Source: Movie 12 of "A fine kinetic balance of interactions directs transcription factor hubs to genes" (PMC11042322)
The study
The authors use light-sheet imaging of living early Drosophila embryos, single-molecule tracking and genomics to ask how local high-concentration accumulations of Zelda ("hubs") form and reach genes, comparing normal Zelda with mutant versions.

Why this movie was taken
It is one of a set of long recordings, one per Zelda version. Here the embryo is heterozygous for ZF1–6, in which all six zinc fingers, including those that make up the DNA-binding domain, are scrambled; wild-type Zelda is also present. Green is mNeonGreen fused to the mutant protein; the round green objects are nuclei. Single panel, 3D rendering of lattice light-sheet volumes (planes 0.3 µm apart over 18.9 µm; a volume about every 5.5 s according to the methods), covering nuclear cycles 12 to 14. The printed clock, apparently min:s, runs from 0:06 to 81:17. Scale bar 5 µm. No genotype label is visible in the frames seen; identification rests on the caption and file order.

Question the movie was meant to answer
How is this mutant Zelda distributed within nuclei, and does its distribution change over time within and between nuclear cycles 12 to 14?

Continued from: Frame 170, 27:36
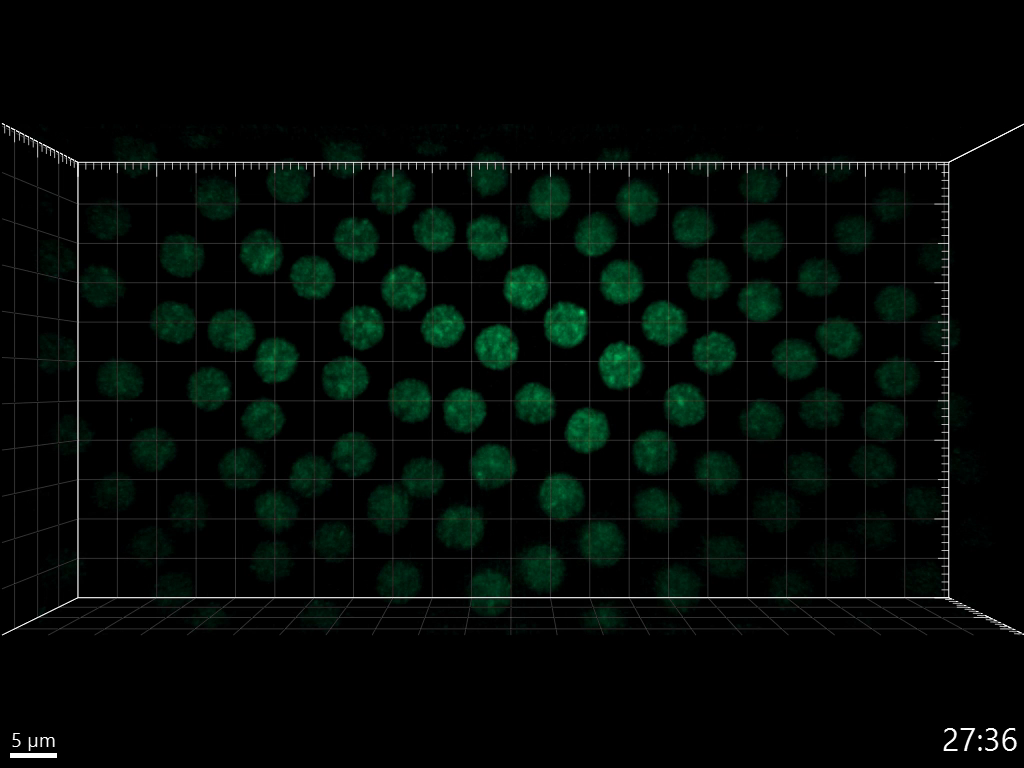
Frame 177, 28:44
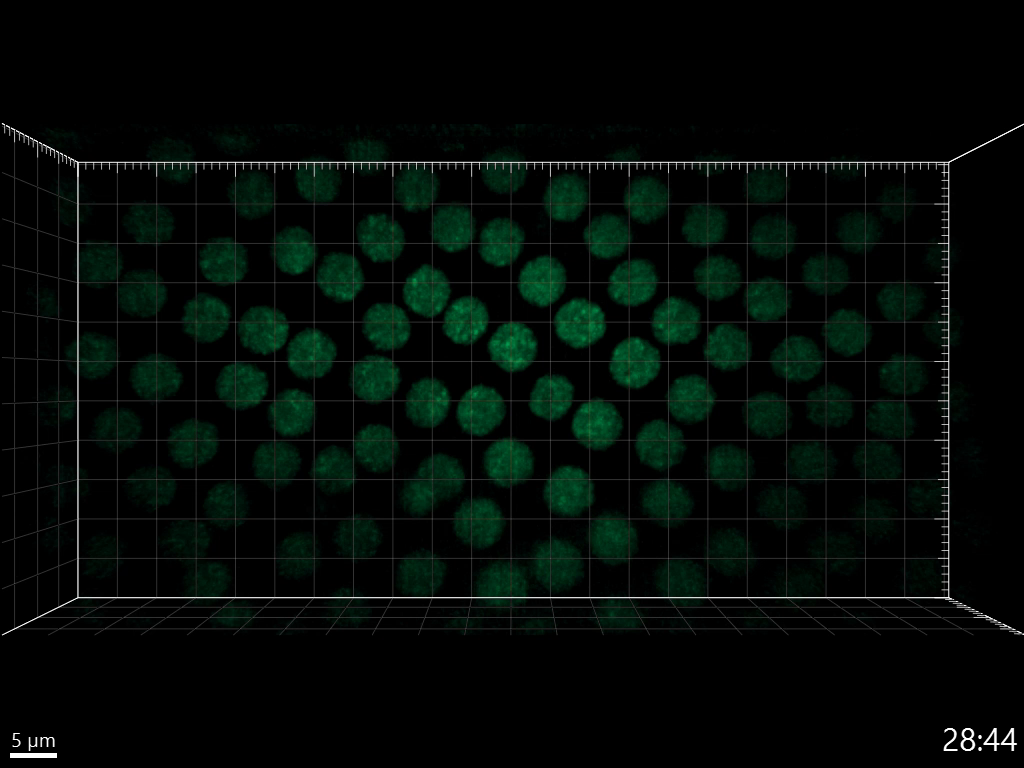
The daughter nuclei keep swelling, and their mutant Zelda reorganises from coarse patches into finer, shifting specks. Diameters rise from about 4.6 to 5.2 µm, close to 1.4-fold in volume, while brightness falls only slightly, so import continues but no longer quite offsets dilution.

The sharp edge focus seen at 27:36 proves lasting. It stays at the same place in its nucleus for about a minute, dimming around 28:05 and standing out again at 28:34, while small internal specks come and go around it. By 28:44 it is weaker among several specks. Its neighbour shows clear foci at 27:55 and an edge focus at 28:24 that is weaker ten seconds later, whereas another nucleus seems to keep small specks on one side from 28:05 onward. Most contacts therefore look brief, but at least one site keeps refilling, as the edge sites of the previous cycle did, although rotation and noise could mimic some turnover. Specks remain about three minutes after import appeared, when softening began in the previous cycle.

The flow is now one-directional, about 3–4 µm on one side and under 1 µm on the other, crowding nuclei between them. Two overlap in projection, probably at different depths.

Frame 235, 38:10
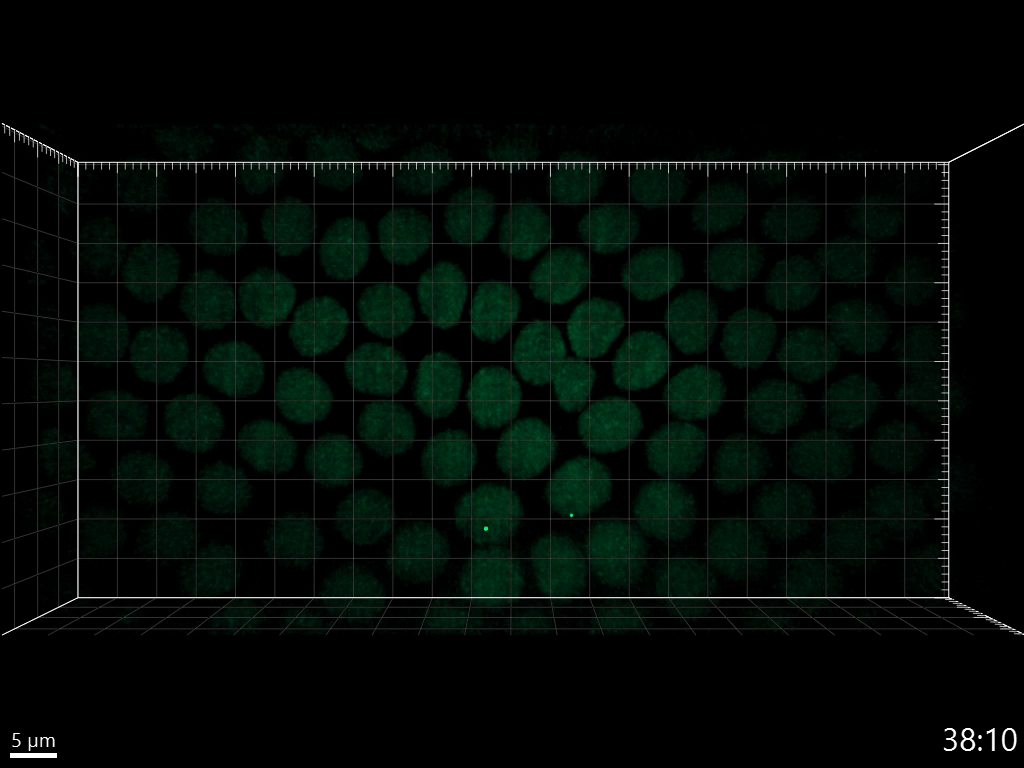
The nuclei are in a long interphase and disperse their small accumulations of mutant Zelda again. Specks are still clear in several nuclei at 30:22, about five minutes after import appeared. They are weaker by 31:49 and sparse by 33:27, and the protein then looks nearly uniform, apart from faint grain. The timing fits the earlier early-interphase pattern, with dispersal perhaps a little slower here. In the paper's wild-type Zelda movie, distinct foci are still visible late in cycle 13, so dispersal this early may reflect the missing DNA binding rather than the cell cycle alone, although the two movies are rendered differently. Two sharp points at 38:10 appear only in that frame, one at a nuclear edge, and may be artefacts rather than hubs.

Diameters rise from about 5.2 to 6.5 µm, roughly twofold in volume and mostly before 35:00, while the signal fades gradually. Dilution with little net import could explain much of this, with bleaching possibly contributing. Outlines stay sharp, so the envelopes are still closed more than sixteen minutes after the last loss began, which supports cycle 13.

The flow has slowed, and the crowded nuclei become oval or flattened. One small nucleus overlaps its neighbour, probably at a different depth.

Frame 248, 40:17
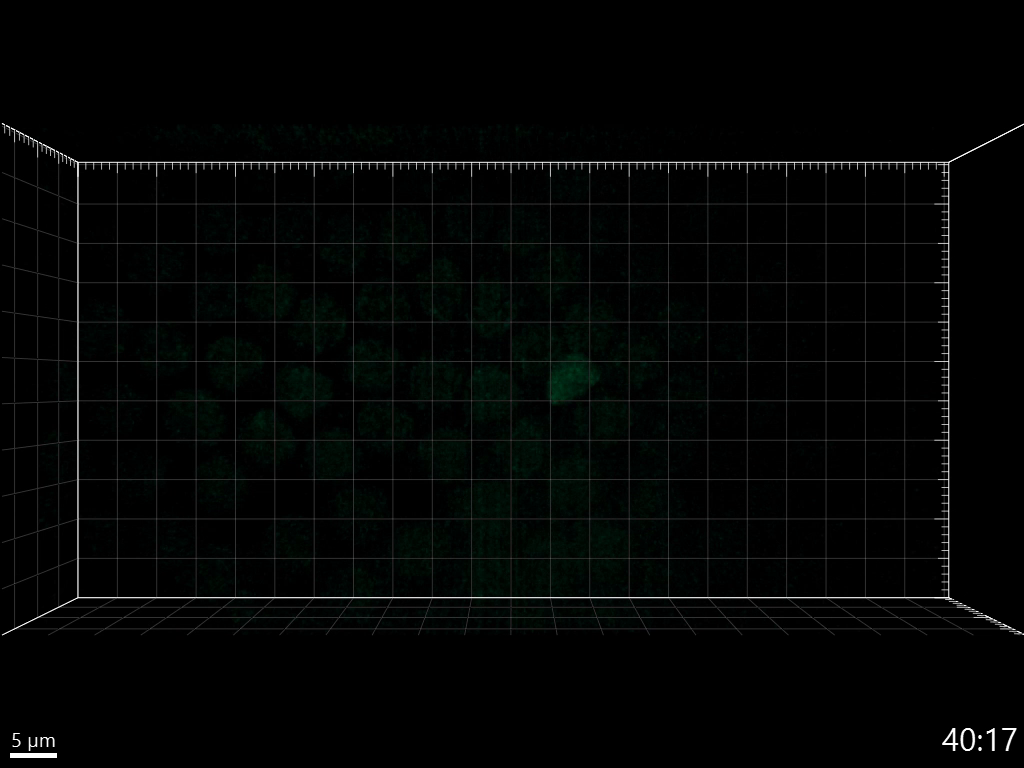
The nuclei enter mitosis again, apparently ending cycle 13, and release their mutant Zelda. The signal begins to fall on one side by about 38:40 and drops steeply across the field from about 39:09, leaving only faint outlines by 40:17. The nuclei do not swell meanwhile, so leakage through permeabilising envelopes fits better than dilution. One side of the field empties about forty seconds before the other, again suggesting a mitotic wave. It now comes from the side opposite to the one that led the first two divisions; in other embryos such waves start from both poles and meet near the middle (PMC3616919), so the field may lie where either can arrive first. No foci gather before the loss and no labelled chromosomes appear. This loss begins about eighteen minutes after the last, supporting entry into cycle 14 next.

The small, crowded nucleus that overlapped its neighbour stays conspicuously bright, which also argues against bleaching as the cause. Its envelope is probably still closed, so it has lagged or dropped out of the synchronous cycle. In other embryos, nuclei with damaged or incompletely replicated DNA often delay and sink inward, but its fate is not yet visible.

The two sharp points at 38:10 vanish by 38:30, so they were probably artefacts.

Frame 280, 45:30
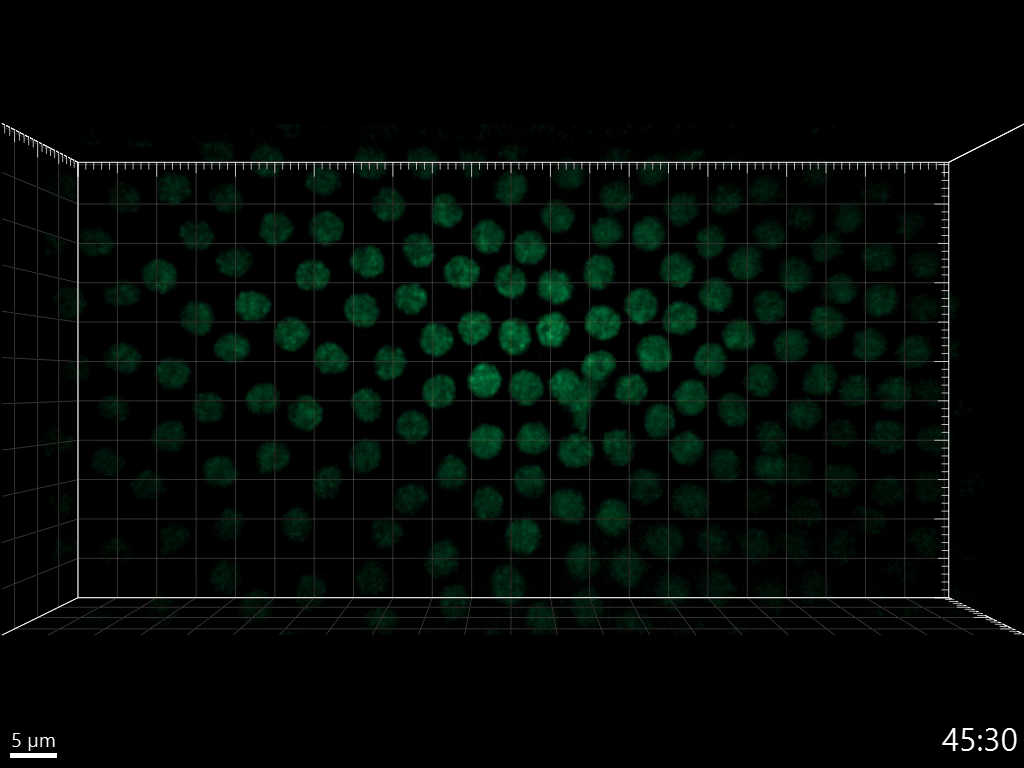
The nuclei complete the division out of cycle 13 and enter what is probably cycle 14, rebuilding their mutant Zelda in about twice as many, smaller daughters. The signal is essentially gone by 42:04, again without labelled chromosomes. Faint import is visible at 43:42 only on the side that emptied first, so the mitotic wave also orders envelope re-formation. By 44:41 the whole field has refilled, with trailing daughters smaller and more irregular. Central nuclei then grow from about 2.9 to 3.5 µm, about 1.7-fold in volume, while staying similarly bright, so import keeps pace with dilution.

Dark gaps between bright patches at 44:41, probably compact chromatin, soften into finer mottling by 45:30. Few distinct foci have formed yet.

The lagging nucleus had also emptied by 42:04, so its envelope was delayed in opening rather than lastingly closed. At its site, a dim, tailed body now refills, perhaps the product of a failed division.

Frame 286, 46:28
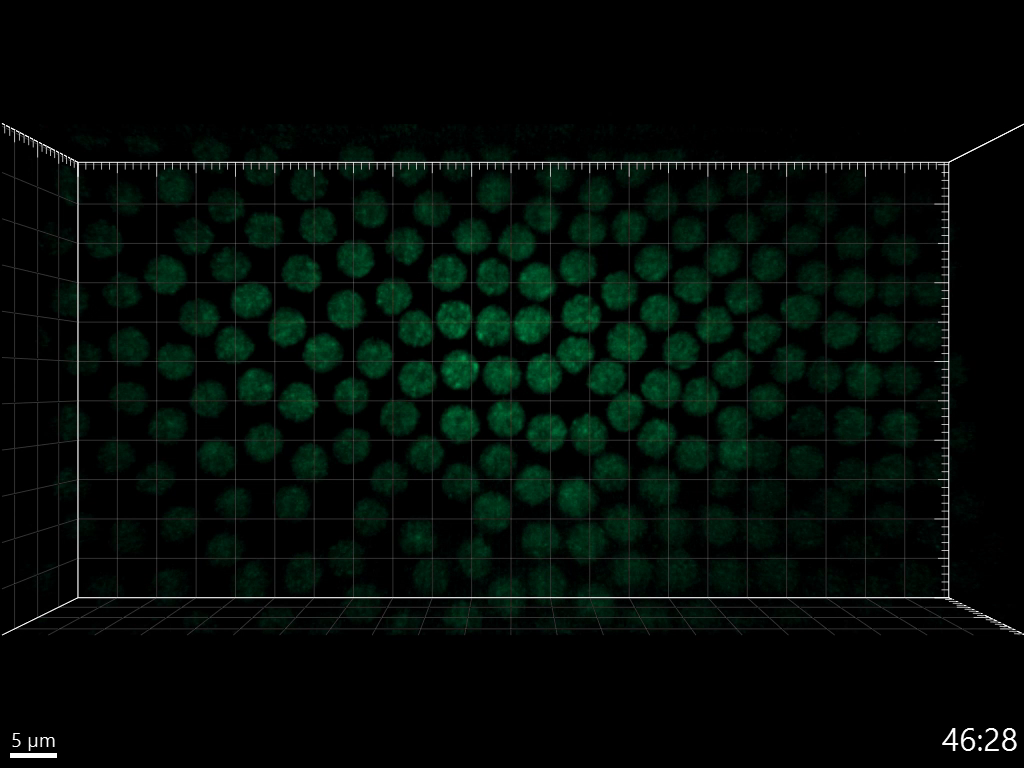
The daughter nuclei keep importing mutant Zelda as they swell in early cycle 14, and its mottling resolves into fine foci. Central nuclei grow from about 3.6 to 4.1 µm, about 1.4-fold in volume, with little loss of brightness, so import still nearly offsets dilution. Specks in a few nuclei by 45:39 shift between frames. By 46:28 several neighbours carry small foci, including a sharp one at a nuclear edge whose persistence is untested. The delay after import is slightly longer than in earlier cycles but of the same order, again favouring assembly linked to nuclear re-formation, although most of the protein stays diffuse.

The tailed body leaves the imaged layer: its tail shortens beneath a neighbour and is gone by 46:18, leaving a small gap, while the neighbour remains round. It probably sinks inward, as defective nuclei do in other embryos, though loss of its protein is possible.

The post-mitotic flow returns in the opposite direction to the previous cycles, as expected if it follows the mitotic wave. Nuclei move about 3 µm on the side that divided first and about 2–3 µm centrally, away from that side and toward one that moves about 1 µm or less, which crowds the nuclei between.

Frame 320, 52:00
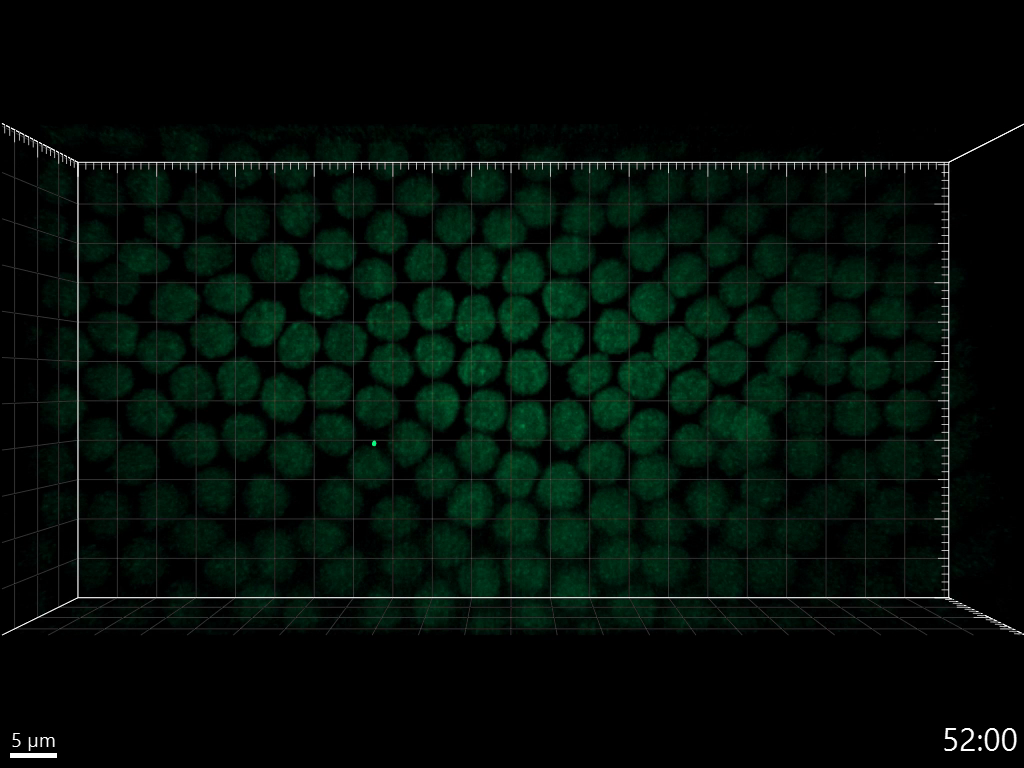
The nuclei keep expanding in early cycle 14, and their mutant Zelda passes from small foci to a finer, more even distribution. Central nuclei grow from about 4.1 to 4.8 µm, roughly 1.5-fold in volume, while their signal gradually dims, so net import no longer offsets dilution, with bleaching possibly contributing.

Specks are still clear in several nuclei at 47:27. A few stand out at 48:15 and 49:14, but none can be followed confidently between these times, and by 51:01 most nuclei show only fine grain. A few faint specks remain at 52:00, so dispersal is incomplete. This timing, about seven to eight minutes after import appeared, resembles the previous cycle and again fits an early-interphase assembly.

Central nuclei shift about 2 µm, mostly before 48:15, then nearly stop, so the post-mitotic flow relaxes. Swelling narrows the spaces between nuclei, and some become oval. On one side a brighter nucleus overlaps its neighbours from about 47:00, probably at another depth. The tailed body does not reappear.

The sharp point outside the nuclei at 52:00 is probably an artefact.

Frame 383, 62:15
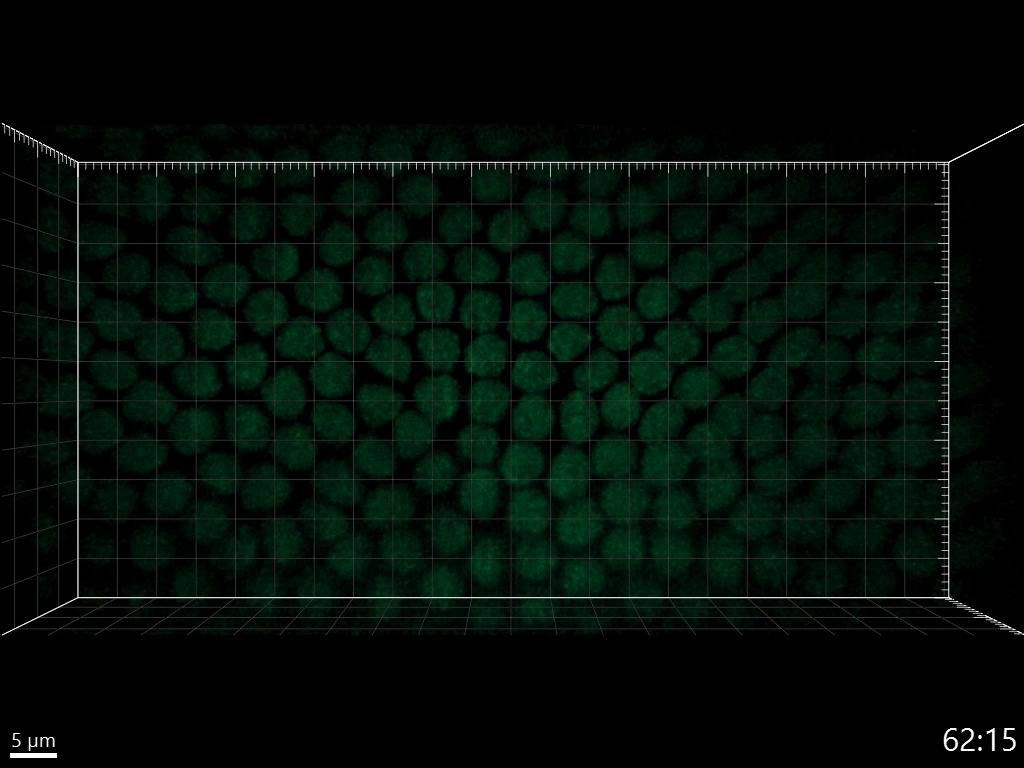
The nuclei settle into the long interphase of cycle 14, losing mutant Zelda signal steadily without re-forming prominent foci. About 23 minutes have passed since the last loss began, already longer than the preceding cycle, and the nuclear outlines remain intact, which supports cycle 14 staging.

Central nuclei stay about 4.5–5 µm across, so in-plane swelling no longer explains the dimming. Bleaching, falling protein levels and dilution by elongation in depth, known from other cycle 14 embryos, are all possible. The decline is gradual and field-wide, unlike the earlier one-to-two-minute mitotic losses. A few faint specks appear at 53:47 and 57:03, but none persists clearly; fading signal makes weak clusters harder to exclude.

Several nuclei become oval or angular, perhaps from crowding or the envelope remodelling known in cycle 14. A small gap between central nuclei narrows as neighbours shift by about 1 µm. A brighter overlapping nucleus on one side is last distinct at 55:25 and may have sunk below the imaged layer.

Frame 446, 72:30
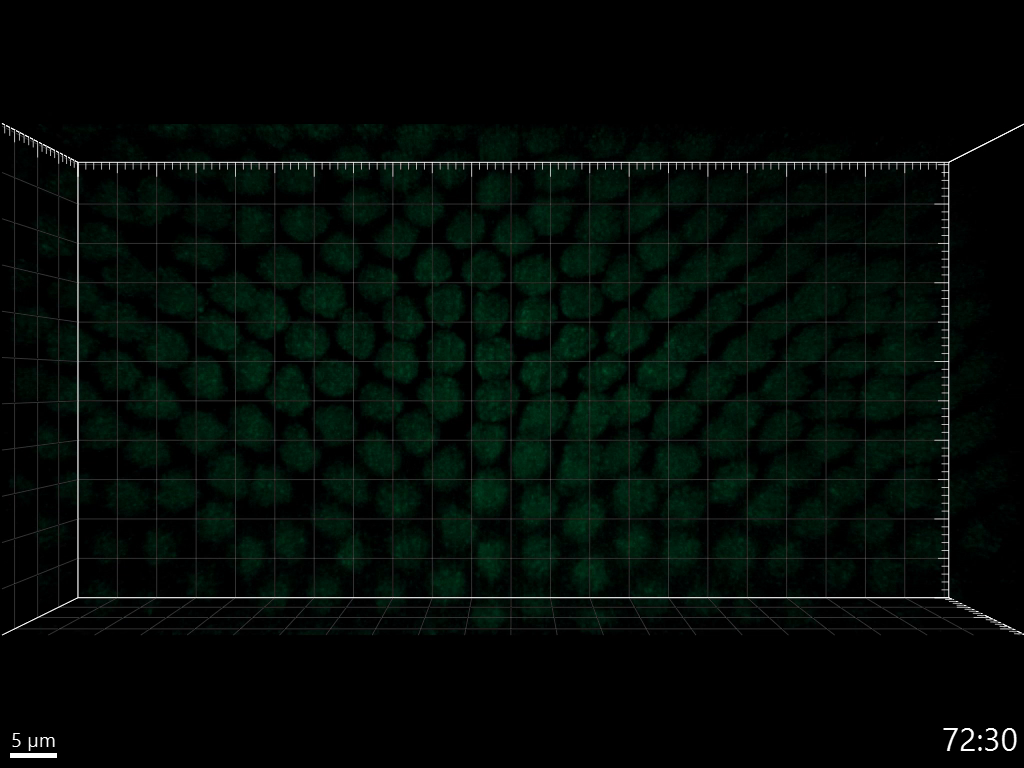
The nuclei remain in the long cycle 14 interphase, and their mutant Zelda keeps declining without returning to prominent foci. Outlines persist nearly half an hour after import resumed and no nuclei divide, while the signal falls gradually across the field, unlike the abrupt mitotic losses. Falling Zelda levels, known from other cycle 14 embryos, could contribute, but bleaching or greater depth could look the same.

A few nuclei show faint specks, most noticeably at 67:28 and again at 72:30, but none can be followed between these times. They may be brief weak clusters, or grain that stands out as the diffuse pool fades. The sharp point at 69:05 appears only once and is probably an artefact.

Central nuclei shift by only about 1 µm and stay near 4.5 µm across. On one side, several become obliquely elongated and overlap their neighbours. This could reflect crowding, or nuclei lengthening in depth during cellularisation and seen at an angle on the curved surface; without a membrane marker, cellularisation itself is not visible.

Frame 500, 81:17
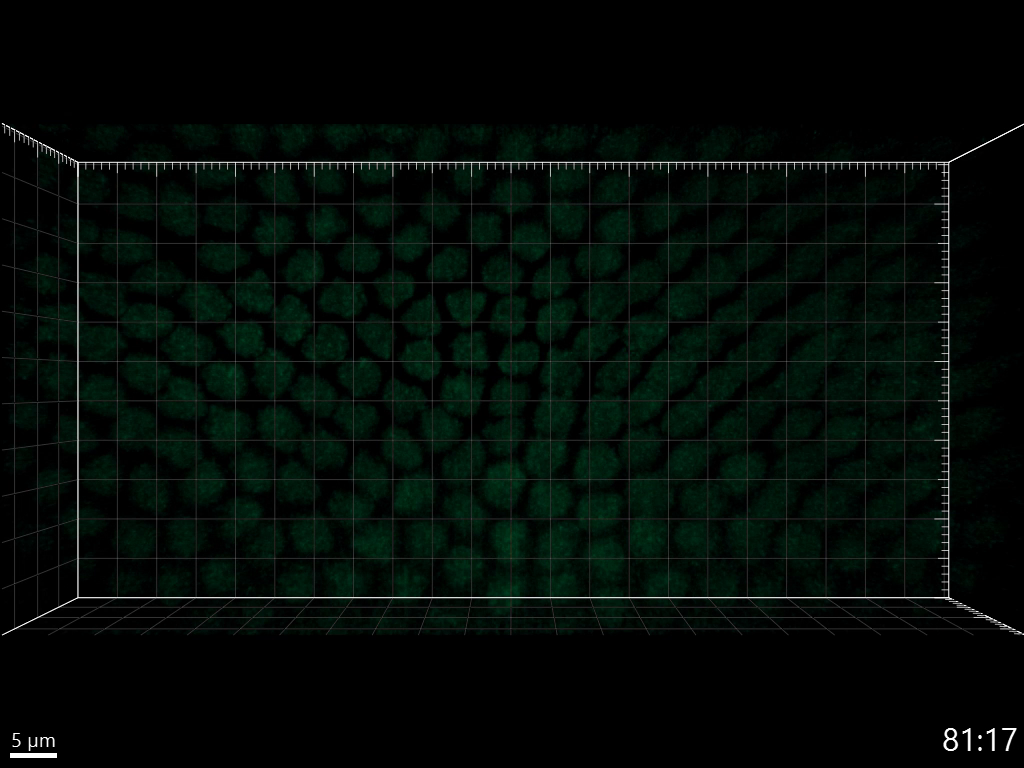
The nuclei stay in the long cycle 14 interphase, about 38 minutes after import resumed, and still retain mutant Zelda. The signal weakens only slightly and stays confined to nuclei. Wild-type Zelda also declines in other cycle 14 embryos, but bleaching or depth could explain this slow fade equally well.

Faint specks become more noticeable in several central nuclei from 76:54 to 79:50, repeatedly in one or two of them, then soften by 81:17. Much of this grain may simply be noise standing out as the diffuse pool fades. Each nucleus nevertheless resembles itself ten seconds later somewhat more than it resembles a neighbour, so some weak structure probably persists briefly, though no speck is as strong or as lasting as those of early interphase. Weak clustering late in the cycle thus remains possible rather than shown.

Central nuclei narrow slightly, by about a twentieth, and several become angular, one nearly triangular, while shifting by about 1–2 µm. On one side, oblique, overlapping outlines persist, compatible with lengthening in depth. There is no sign of gastrulation, so the movie ends with Zelda largely diffuse despite scrambled fingers, its clearest enrichment having followed each nuclear re-formation.

